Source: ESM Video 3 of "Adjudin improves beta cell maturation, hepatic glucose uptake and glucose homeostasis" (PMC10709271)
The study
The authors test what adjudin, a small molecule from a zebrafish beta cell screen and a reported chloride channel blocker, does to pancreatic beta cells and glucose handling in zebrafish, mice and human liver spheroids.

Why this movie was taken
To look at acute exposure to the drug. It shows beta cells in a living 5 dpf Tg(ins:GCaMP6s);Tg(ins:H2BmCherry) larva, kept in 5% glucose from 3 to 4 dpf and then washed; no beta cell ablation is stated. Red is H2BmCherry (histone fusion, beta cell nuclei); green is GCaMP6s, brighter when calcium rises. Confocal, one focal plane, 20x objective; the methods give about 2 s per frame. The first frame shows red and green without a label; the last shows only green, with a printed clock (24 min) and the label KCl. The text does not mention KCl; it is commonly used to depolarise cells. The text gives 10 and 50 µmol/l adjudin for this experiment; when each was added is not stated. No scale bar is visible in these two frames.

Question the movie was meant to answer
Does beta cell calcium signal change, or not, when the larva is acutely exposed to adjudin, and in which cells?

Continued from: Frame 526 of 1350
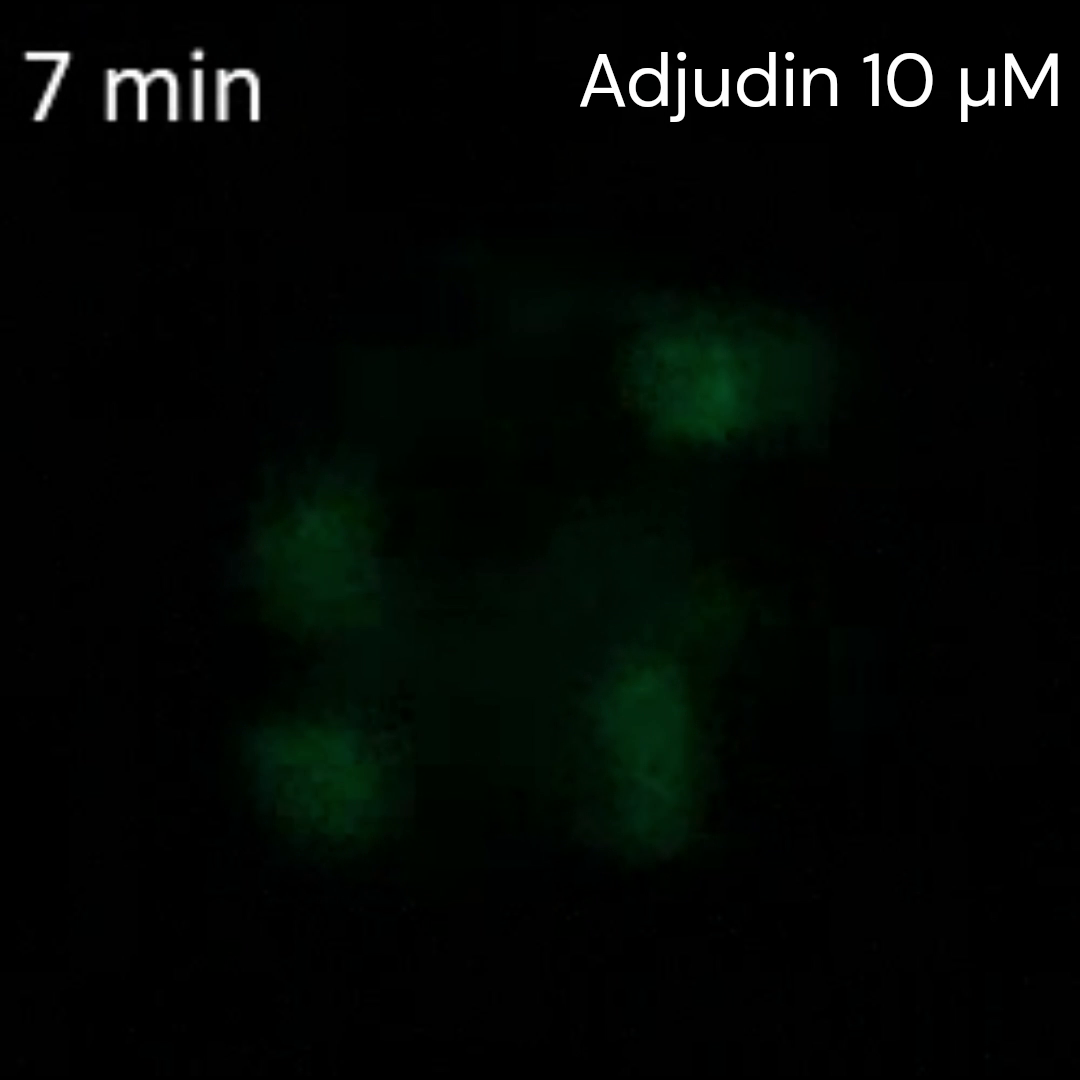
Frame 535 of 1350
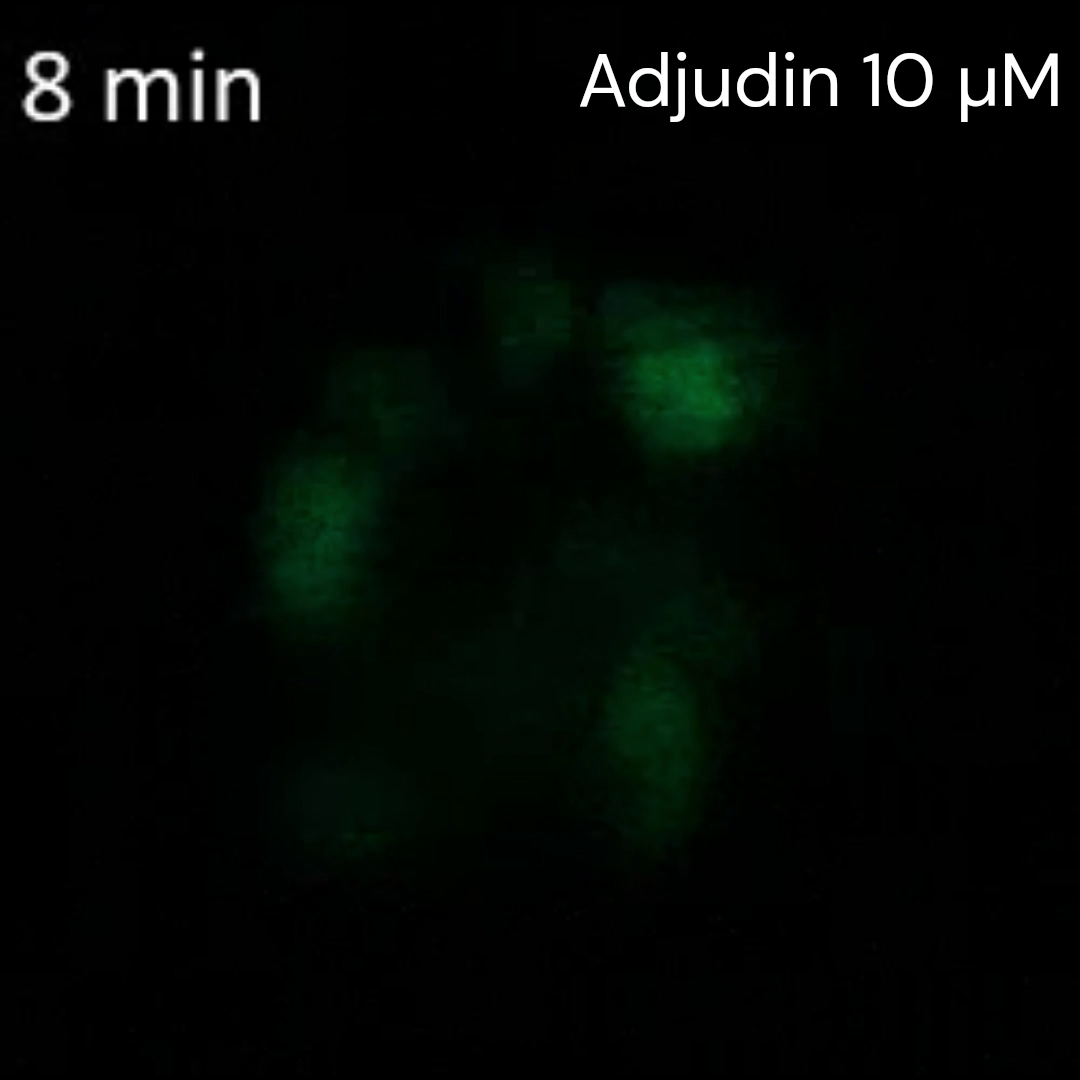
The islet is probably tilting or shifting through the focal plane, with a calcium rise in some cells possible on top. The islet is nearly steady at first; then, between successive images, GCaMP6s strengthens in the intermediate edge cell and in the late-flaring cell across the islet, and the two lost far-end cells reappear faintly. Meanwhile the near-side edge cell almost vanishes and the elongated cell dims slightly. Gains toward the far end paired with losses at the near end, along with altered outlines, fit movement better than calcium clearing from one end while entering at the other.

The late-flaring cell gains most and in a compact core, so renewed voltage-gated entry there remains plausible. The central cell stays very faint, and no rise spans the islet.

The far-end cells' return supports focal movement in their final loss. They come back to only about a fifth of their peak, however, and they had faded gradually, so most of their decline under 10 µmol/l adjudin was probably calcium clearance.

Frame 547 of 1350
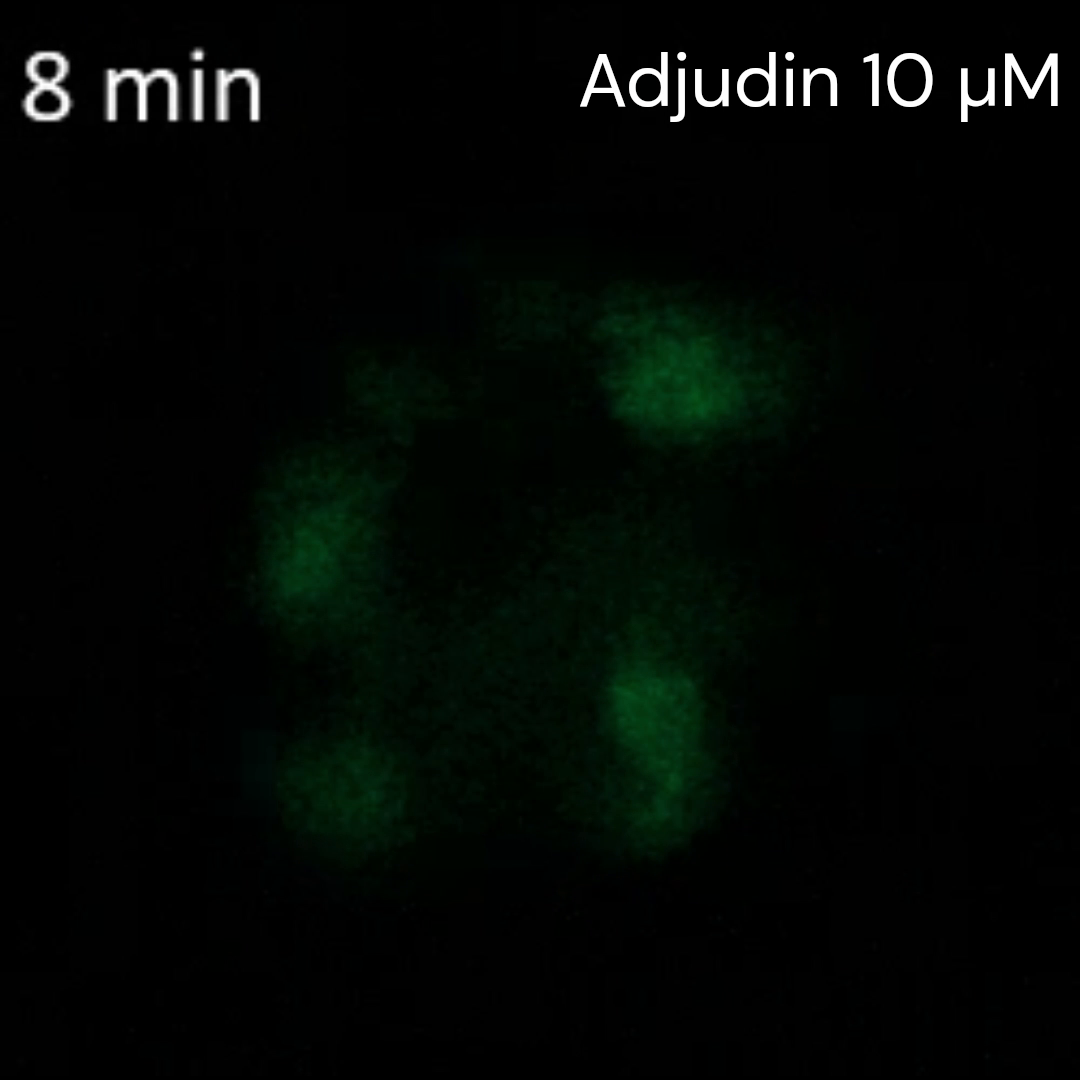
The islet is probably rocking through the focal plane again, with little evidence of a new calcium response to 10 µmol/l adjudin. Within several seconds the near-side edge cell returns strongly, while the late-flaring cell and the intermediate edge cell dim and the two far-end cells drop out. Over the next several seconds the pattern partly reverses: the late-flaring and intermediate cells recover, the far-end cells return faintly and the near-side cell weakens. Coordinated, reversible trading between the two ends fits tissue motion, perhaps from the gut, better than calcium entering and leaving separate cells in step.

Two cells do not quite follow this. The elongated cell gains signal and keeps it as its near-side neighbour falls back, so a modest calcium rise is possible there. The late-flaring cell recovers incompletely, without its compact core; a brief elevation may have ended, but my case for renewed entry there is now weaker. The central cell stays barely visible, which could mean low calcium or lost focus.

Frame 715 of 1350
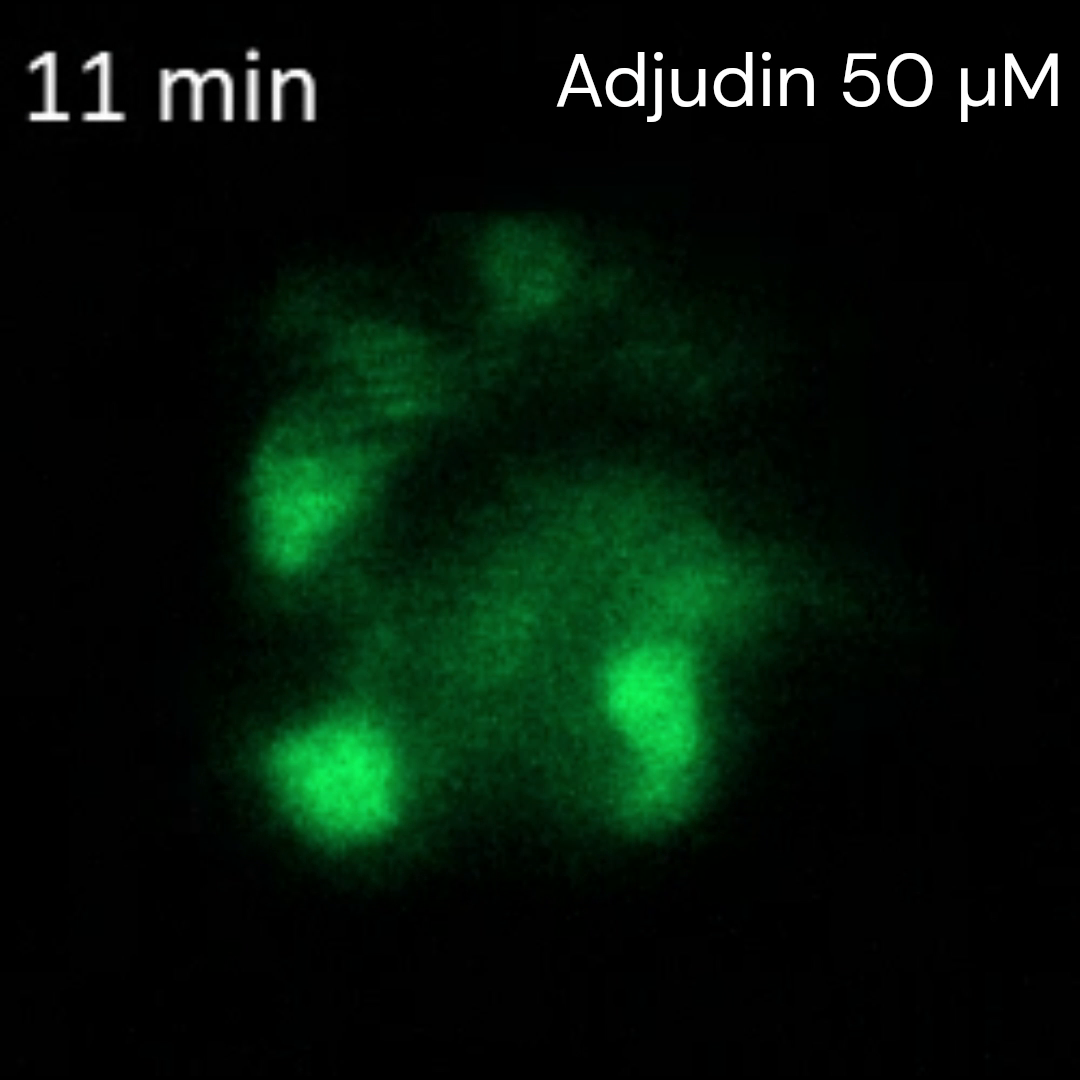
Several beta cells are very probably raising calcium strongly, beginning before the switch to 50 µmol/l adjudin. About a minute before the label changes, one or two cells between the central cell and the far end flare abruptly to become the brightest in the islet, and the central cell rises with them, as the late-flaring cell fades. The elongated cell is already climbing when the label changes; within about 20 seconds of the change it and the near-side edge cell jump to the strongest signal so far, near the display limit. The intermediate edge cell and the far-end cells follow about half a minute later, and the late-flaring cell briefly returns with them before fading again. The first two then decline partly but remain high.

Both ends now gain together, so focal trading cannot explain the rise, although altered outlines show that movement continues. The staggered onset suggests depolarisation and voltage-gated entry at different thresholds; metabolic effects or store release could contribute. Because the activity starts under the 10 µmol/l label, a delayed response to that dose, perhaps boosted by the second, is at least as likely as a pure effect of 50 µmol/l. Disturbance from adding solution remains possible.

My initial prediction that chloride channel block might lower calcium looks wrong for the responding cells.

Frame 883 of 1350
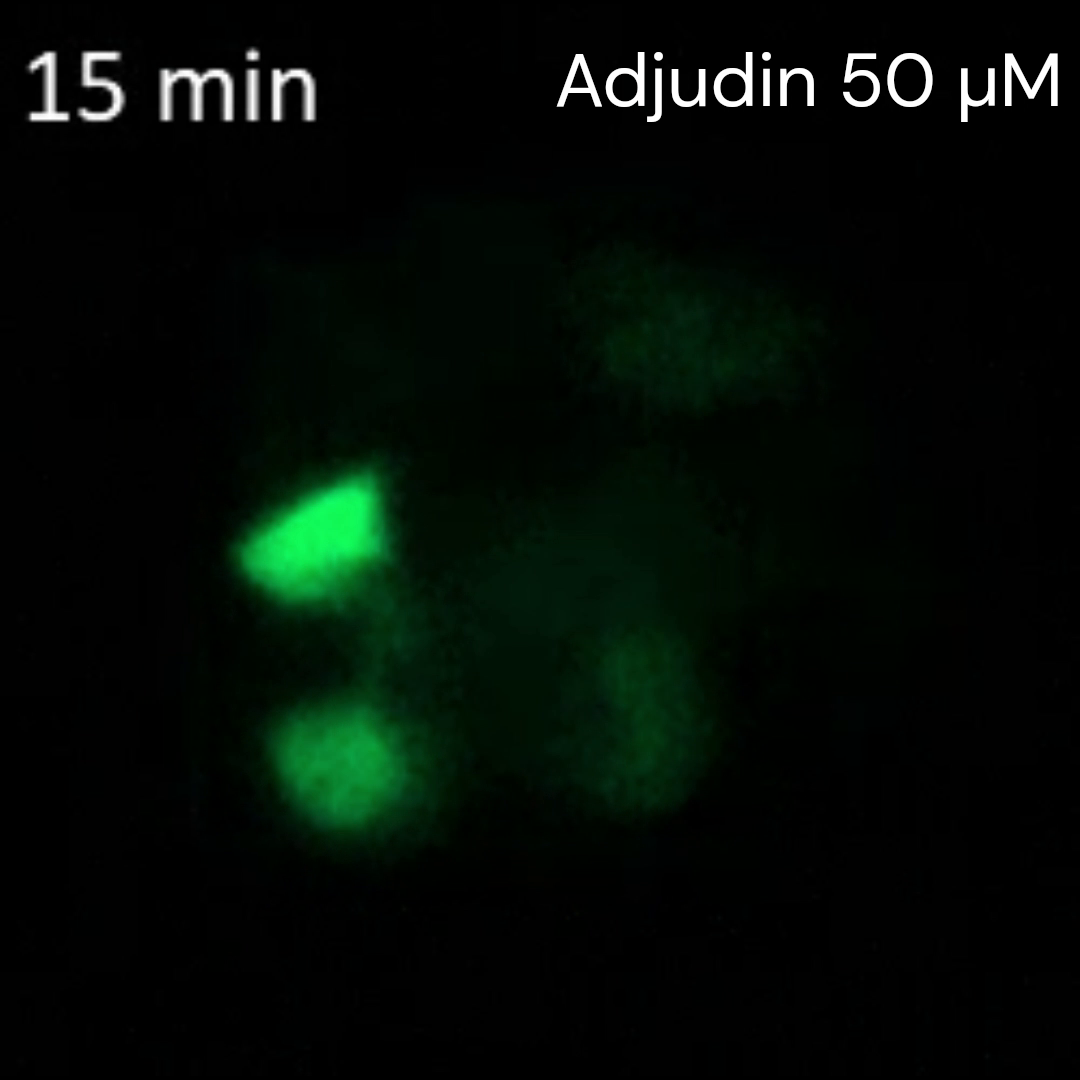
The islet's calcium response under 50 µmol/l adjudin first strengthens and is then largely lost, leaving one cell strongly active. GCaMP6s rises again in the near-side edge cell, the elongated cell and, most of all, the intermediate edge cell, so the earlier partial decline was not yet recovery. About two minutes in, the elongated cell drops steeply within roughly 40 seconds and keeps fading. The far-end cells and central haze disappear too, while the near-side edge cell falls only partly and the intermediate edge cell stays very bright.

The elongated cell dims roughly in place, which favours calcium clearance over focal loss, although the intermediate cell's sharper wedge shape suggests some movement. Its persistence argues against uniform bleaching. Calcium channel inactivation or potassium channel opening could end entry in most cells; sustained depolarisation, or less likely calcium overload, could hold it in one. A delayed suppressive drug effect is also possible. KCl should test whether the dimmed cells can still respond.

The late-flaring cell comes and goes weakly and is still faintly visible at the end, so it has not been lost.

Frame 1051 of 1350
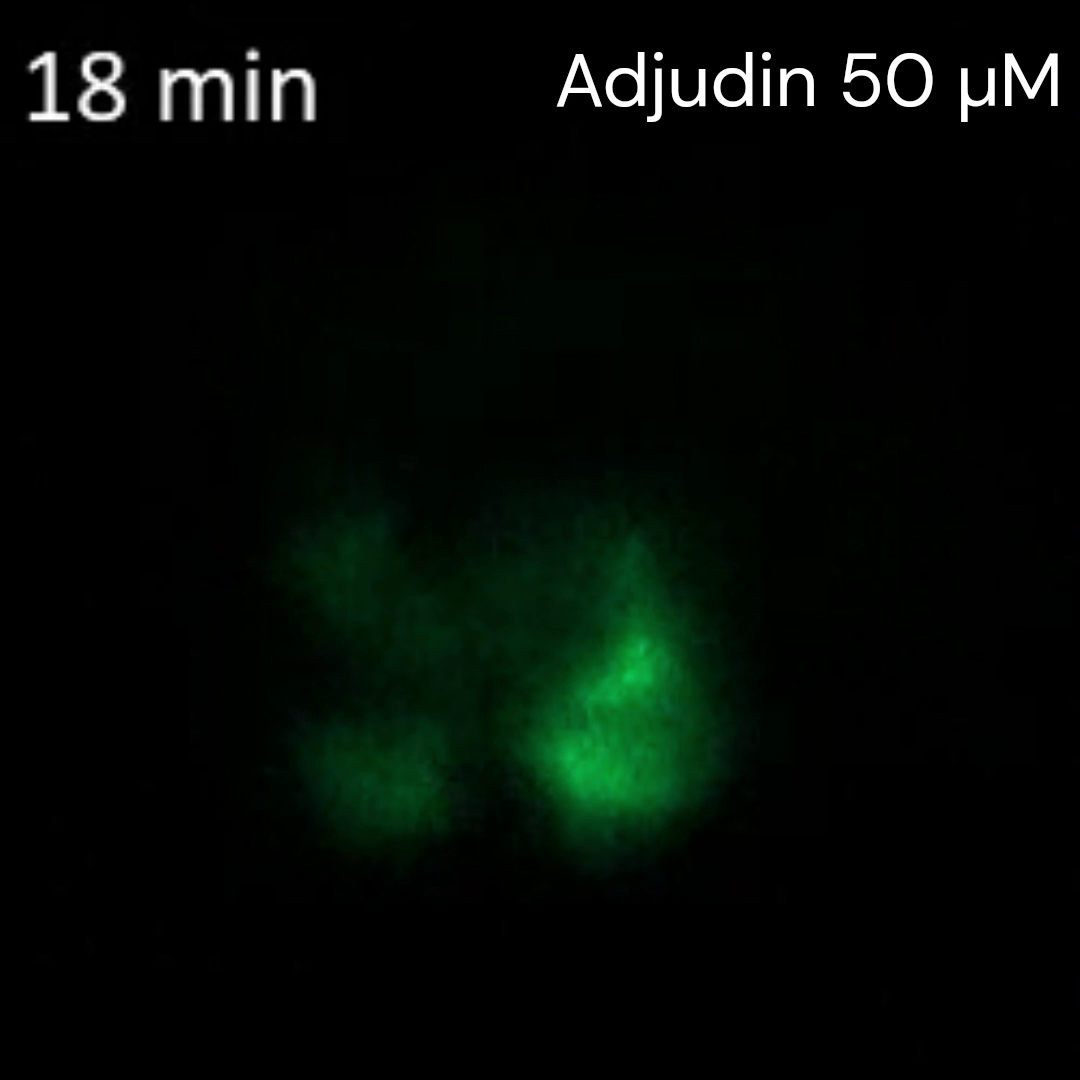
Calcium activity under 50 µmol/l adjudin has probably passed from the edge cells back to the elongated cell's region. Over about a minute and a half, GCaMP6s falls steeply in the intermediate edge cell and more gradually in the near-side edge cell, and both stay low. As they fade, signal builds slowly around the elongated cell, becomes strong, dips, partly returns and weakens again. It begins at that cell's near end and spreads beyond its earlier outline there, so a neighbouring cell lying deeper toward the near end may contribute. The partner that fired with the elongated cell under 10 µmol/l stays dark.

Repolarisation with calcium clearance in some cells, and renewed voltage-gated entry in others, would explain this. A simple end-to-end tilt fits poorly, because the near-side cell dims beside the brightening region, but changed outlines and loss of the late-flaring cell keep an oblique focal shift in play.

My note on the elongated cell's loss needs softening: signal there recovered without KCl, which weakens lasting suppression or damage, though the recovering cell may not be the same one. The edge cell's fall likewise makes irreversible calcium overload less likely. Adjudin's response looks unsynchronised and recurrent rather than one sustained islet-wide rise.

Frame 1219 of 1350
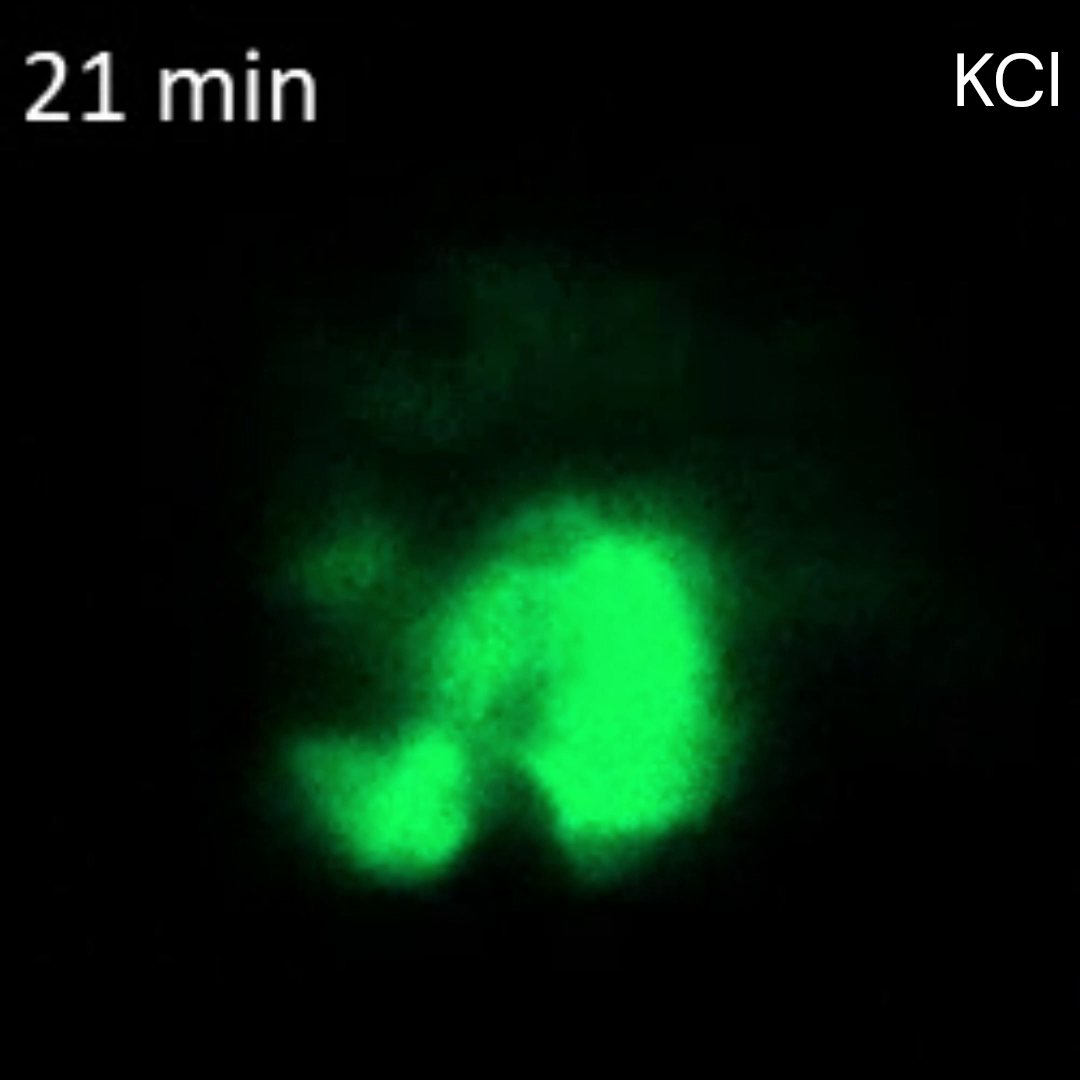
The islet is already raising calcium in several cells before KCl is named, and then responds strongly but in a staggered way. In the 50 seconds or so before the label changes, GCaMP6s climbs in the elongated cell, in the central region and, more weakly, in the far-end and late-flaring cells; just before the change the near-side edge cell rises strongly and the intermediate one begins to. No end of the islet loses signal meanwhile, so focal trading is unlikely. This is either renewed adjudin-period activity or a response to handling before the label. As KCl appears the elongated cell has just dipped, the intermediate edge cell peaks and the far-end cells come up clearly, then fade. The intermediate cell peaks again about a minute later and soon drops; then the elongated cell and the central region reach the strongest signal so far, at the display limit. The elongated cell's former partner shows no clear share of this.

Raised external potassium should depolarise beta cells directly and open voltage-gated calcium channels. Uneven or slow potassium arrival in the larva could explain the staggering; in a DMSO-treated larva filmed by the same group, the steep rise came about three to four minutes after the KCl label. Repolarisation, channel inactivation or focal movement could explain the intermediate cell's falls.

Both edge cells that had dimmed brighten again, so exhausted calcium entry or damage by adjudin is unlikely there.

